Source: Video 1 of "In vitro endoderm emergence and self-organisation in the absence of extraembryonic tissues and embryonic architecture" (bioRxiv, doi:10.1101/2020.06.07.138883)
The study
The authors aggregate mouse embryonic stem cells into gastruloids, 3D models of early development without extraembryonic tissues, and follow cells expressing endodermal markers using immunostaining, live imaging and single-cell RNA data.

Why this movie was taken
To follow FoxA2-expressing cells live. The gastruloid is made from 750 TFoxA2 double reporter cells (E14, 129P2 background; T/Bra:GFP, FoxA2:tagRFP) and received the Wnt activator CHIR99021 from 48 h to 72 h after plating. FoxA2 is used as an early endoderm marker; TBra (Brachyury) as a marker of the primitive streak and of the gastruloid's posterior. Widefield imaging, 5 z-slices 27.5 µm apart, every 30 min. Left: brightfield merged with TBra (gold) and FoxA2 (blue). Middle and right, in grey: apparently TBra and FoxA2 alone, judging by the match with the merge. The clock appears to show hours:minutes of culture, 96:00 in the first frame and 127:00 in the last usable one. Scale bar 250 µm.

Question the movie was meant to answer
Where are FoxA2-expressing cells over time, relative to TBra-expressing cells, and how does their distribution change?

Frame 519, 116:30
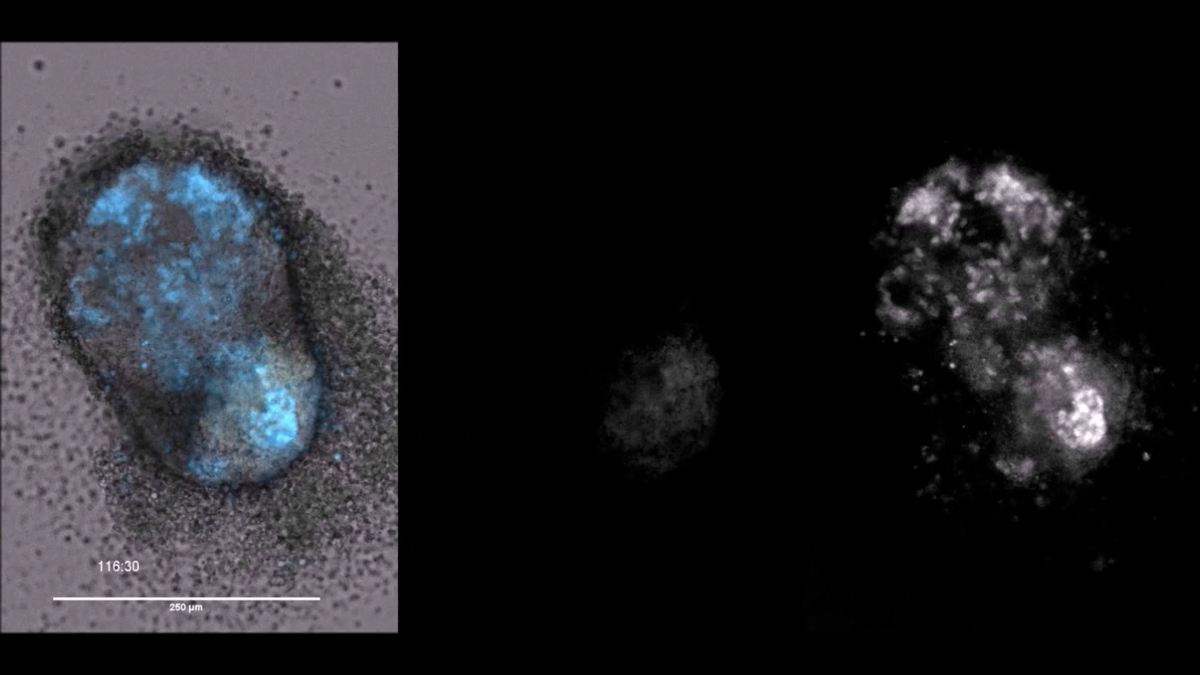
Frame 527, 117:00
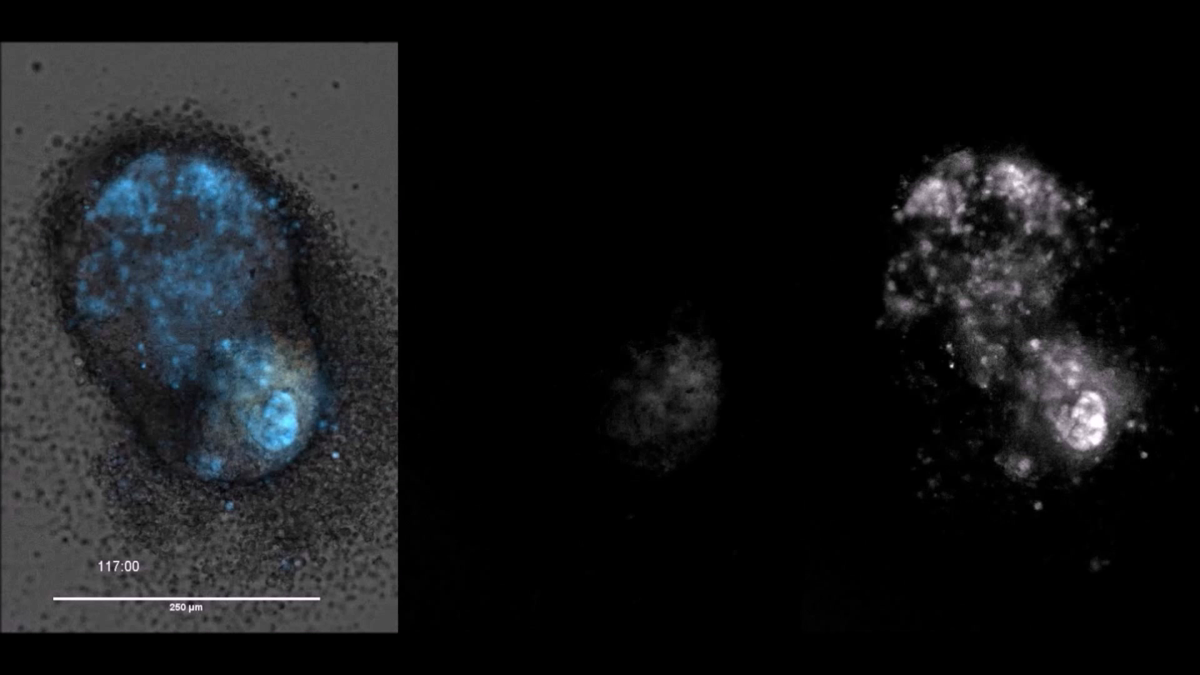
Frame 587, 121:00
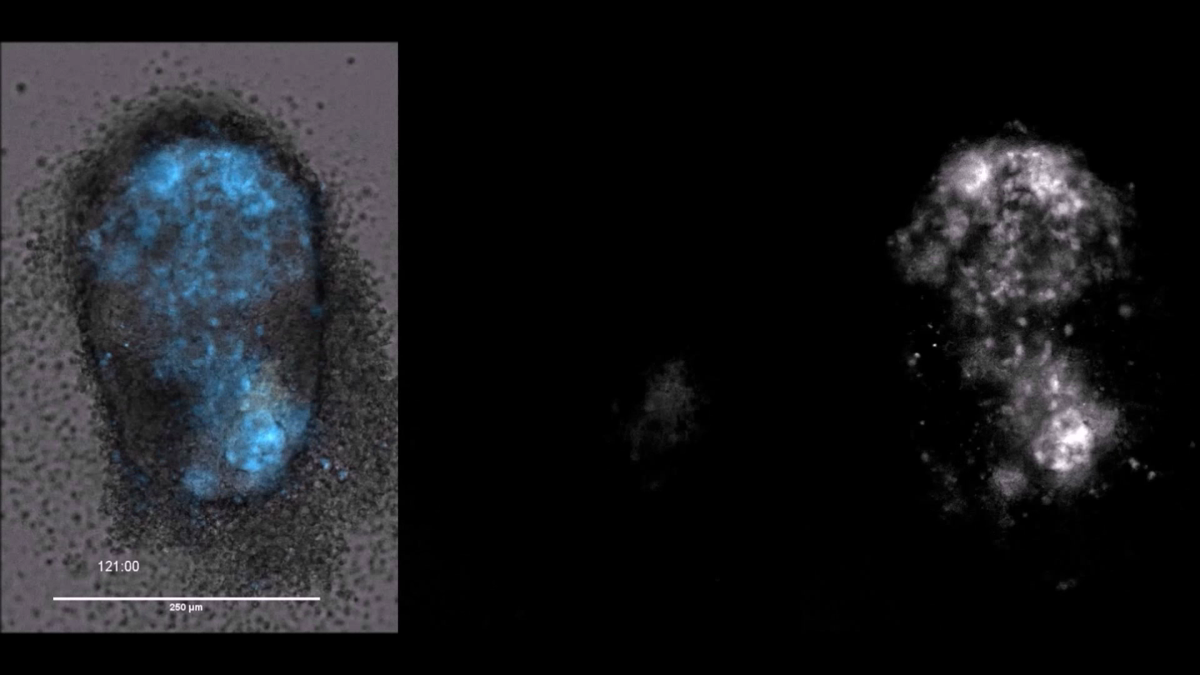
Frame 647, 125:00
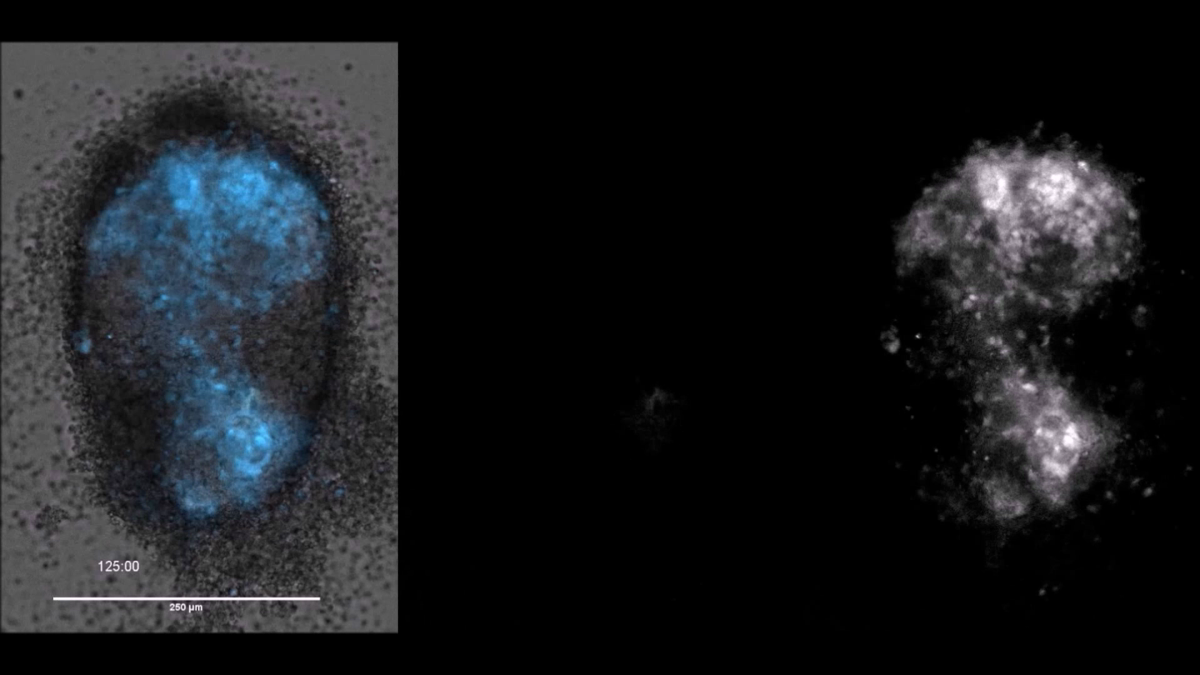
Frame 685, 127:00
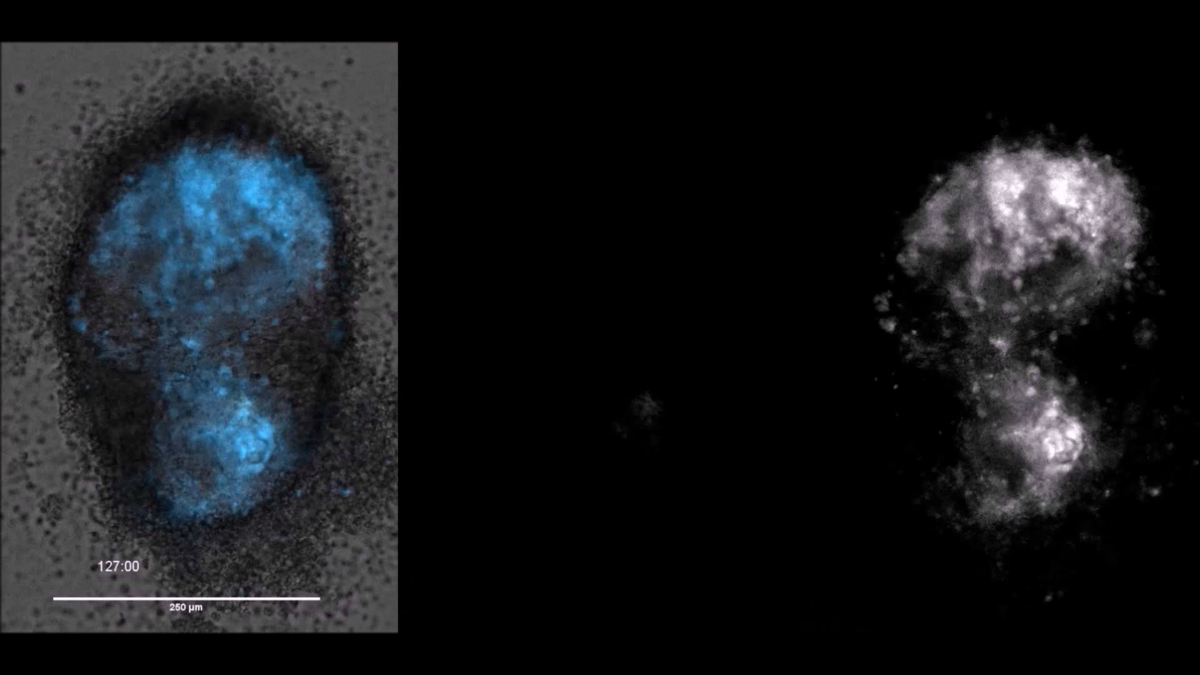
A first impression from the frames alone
The last detectable TBra signal overlies FoxA2-rich tissue instead of the posterior tip. Seen: the TBra domain loses its waist shoulder first, then fades toward the posterior tip, and from about 118:30 survives as a shrinking patch over or just anterior to the posterior FoxA2 body. The anterior FoxA2 mass is similarly bright yet gives no signal in the TBra channel, which argues against FoxA2 bleed-through as the source. Established: TBra is usually kept longest at the posterior tip of elongating gastruloids, and joint TBra and FoxA2 expression is typical of node and notochord. Inference: the remnant may be a small axial-mesoderm-like population, or FoxA2 tissue may locally sustain TBra. Overlap in projection, thicker tissue or uneven bleaching could mimic this.

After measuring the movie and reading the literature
Last Brachyury glow sits ahead of the tip
In this single filmed mouse gastruloid the Brachyury reporter fades everywhere but is lost later in a small patch about 110 micrometres ahead of the tail end than at the end itself; the patch shows no significant FoxA2 enrichment, and whether it marks midline cells, moving cells or an imaging effect cannot be told.

Brachyury marks the posterior end of a gastruloid; with FoxA2 it marks notochord (PMC10651091). A last Brachyury signal over FoxA2 tissue could therefore hint at midline cells. The tests that would settle this, optical sections, an axial marker, a bleaching control and a second movie, are not available. Everything below is one gastruloid.

The remnant is real. Between 118 and 127 h the area above 8 grey levels shrinks from 8747 to 643 px, ending as a patch about 18 um wide, 0.29 of the body length from the posterior end. The terminal 12% reads zero from 124 h. FoxA2 bleed-through is not the source: the brightest anterior FoxA2 tissue gives zero at 19 of 19 time points.

The link to FoxA2 is not supported. By then FoxA2 reporter fills nearly the whole posterior lobe, and the patch carries more FoxA2 than the median random disc at 8 of 19 time points, never significantly. It lies beside the brightest FoxA2 ring. Nor was there a bright tip that switched off: at 13 of 13 times sampled the signal was centred inside the tip.

I first thought that a uniform fade, cut off by a clipped black level, explained it all. It does not. That model fits four of seven intervals well and fails in the three covering 112-122 h. Axial zones that start equal at 114 h (74 and 74) stand at 13 and 27 by 122 h; the patch zone loses signal more slowly than its neighbours from about 114 h, for pedestals of 10 to 40. The peak also stops falling after 124.5 h. Loss was therefore regionally unequal.

What makes it unequal is open. The body turns and the patch shifts sideways around 116-118 h, a possible refocus occurs at 117 h, and projection mixes depths. Cell-free medium dims in both channels, and two sisters shown at 144 h keep a bright tip, so part of the overall fade is plausibly caused by imaging or poor health; this is inference.

The preprint already describes the candidate cells. A few TBra+/FOXA2+ cells ahead of the tip at 120 h are called consistent with midline structures, FACS finds 7.17% double-positive cells, and Fig 6C prints the leftover spot at 128 h without comment. Only the unequal time course is new.

Verdict: position and later loss confirmed in one gastruloid, FoxA2 association not shown, cause undecided. Interest is low.

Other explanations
1. A few TBra+/FoxA2+ midline-like cells truly keep TBra longer. FOR: slower loss in the 20-30% zone from equal start at 114 h; peak plateau after 124.5 h; the paper stains such cells ahead of the tip at 120 h (Fig 4C.5), draws them (Fig 9), and FACS at 120 h gives 7.17% double positive and 1.53% TBra-only. AGAINST: FoxA2 enrichment 0 of 19 time points significant; no z information or axial marker; cell motion into the zone not excluded. About 30%.
2. Posterior programme shut down tip-first in a poorly elongating, debris-shedding gastruloid, with no special identity in the survivors. FOR: tip-first loss; sisters in Fig 6B have long tails with strong TBra at 144 h (2 of 2 shown). AGAINST: no health marker. About 15%, and compatible with the main account.
3. FoxA2 tissue sustains TBra locally. AGAINST: FoxA2 vs residual T r = 0.23, 0.22, 0.07, 0.35, 0.23, 0.01, 0.04 in seven windows (weakly positive in all seven, which is mildly for it); patch lies beside the FoxA2 peak; tip FoxA2 61-72 with T at zero, 124-127 h. About 4%.
4. FoxA2 bleed-through: excluded, 19 of 19. Any bleed below the clipped level would be invisible, but it could not make this patch.
5. Refocus at 117 h: may distort the 114-118.5 h comparison (FoxA2 sharpness unchanged, 0.060-0.062), but unequal loss continues in 118.5-121 h (0.171 vs 0.072 for 12-20 vs 20-30%, pedestal 20).

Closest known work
Nearest: the source preprint (opened). Same line and movie; already proposes TBra+/FOXA2+ midline-like cells ahead of the tip at 120 h. Left over as new: only the time course, i.e. slower reporter loss at 20-30% of the axis than at the tip, in one gastruloid.
PMC10651091 (opened by keyword): says notochord is characterised by co-expression of brachyury and Foxa2; Noto/T/Foxa2 reporter cells in embryos. Differs: no gastruloid passage returned.
PMC9033300 (opened by keyword): T-Bra-GFP gastruloids; Foxa2+/E-cad+ core surrounded by T-Bra+ cells near the tip; T-Bra/Sox17 cells mapped at 96 h. Differs: no late fading remnant in the passages read.
PMC13623378 (opened by keyword): spatial map of 26 gastruloids; no notochord class in the marker list returned.
PMC5702072 (opened by keyword, abstract in search): T/Bra at one end of elongating gastruloids; no Foxa2 passage in the body returned.

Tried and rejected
- My first reading, that a uniform fade with a clipped black level is enough: rejected for 112-121 h by the zone test and by 3 of 7 ranked-intensity windows. In several windows the area comparison was capped at 15,000 px and is not used.
- Optical-flow decay map: suggests uneven loss, but tracing correlation is 0.70 at 112 h.
- Pedestal from traced regression: unstable, -5.8 to 22.
- Panel alignment in a check hit the search edge; redone in a check (best offset within 1-2 px; correlation for T falls to 0.16 by 126 h as signal vanishes).
- T-F correlation inside the lobe (0.23-0.53): not evidence of co-expression, since both fall at the body edge; replaced by random discs.
- Nine literature searches (33 and related) match titles and abstracts only; none returned a late fading remnant.

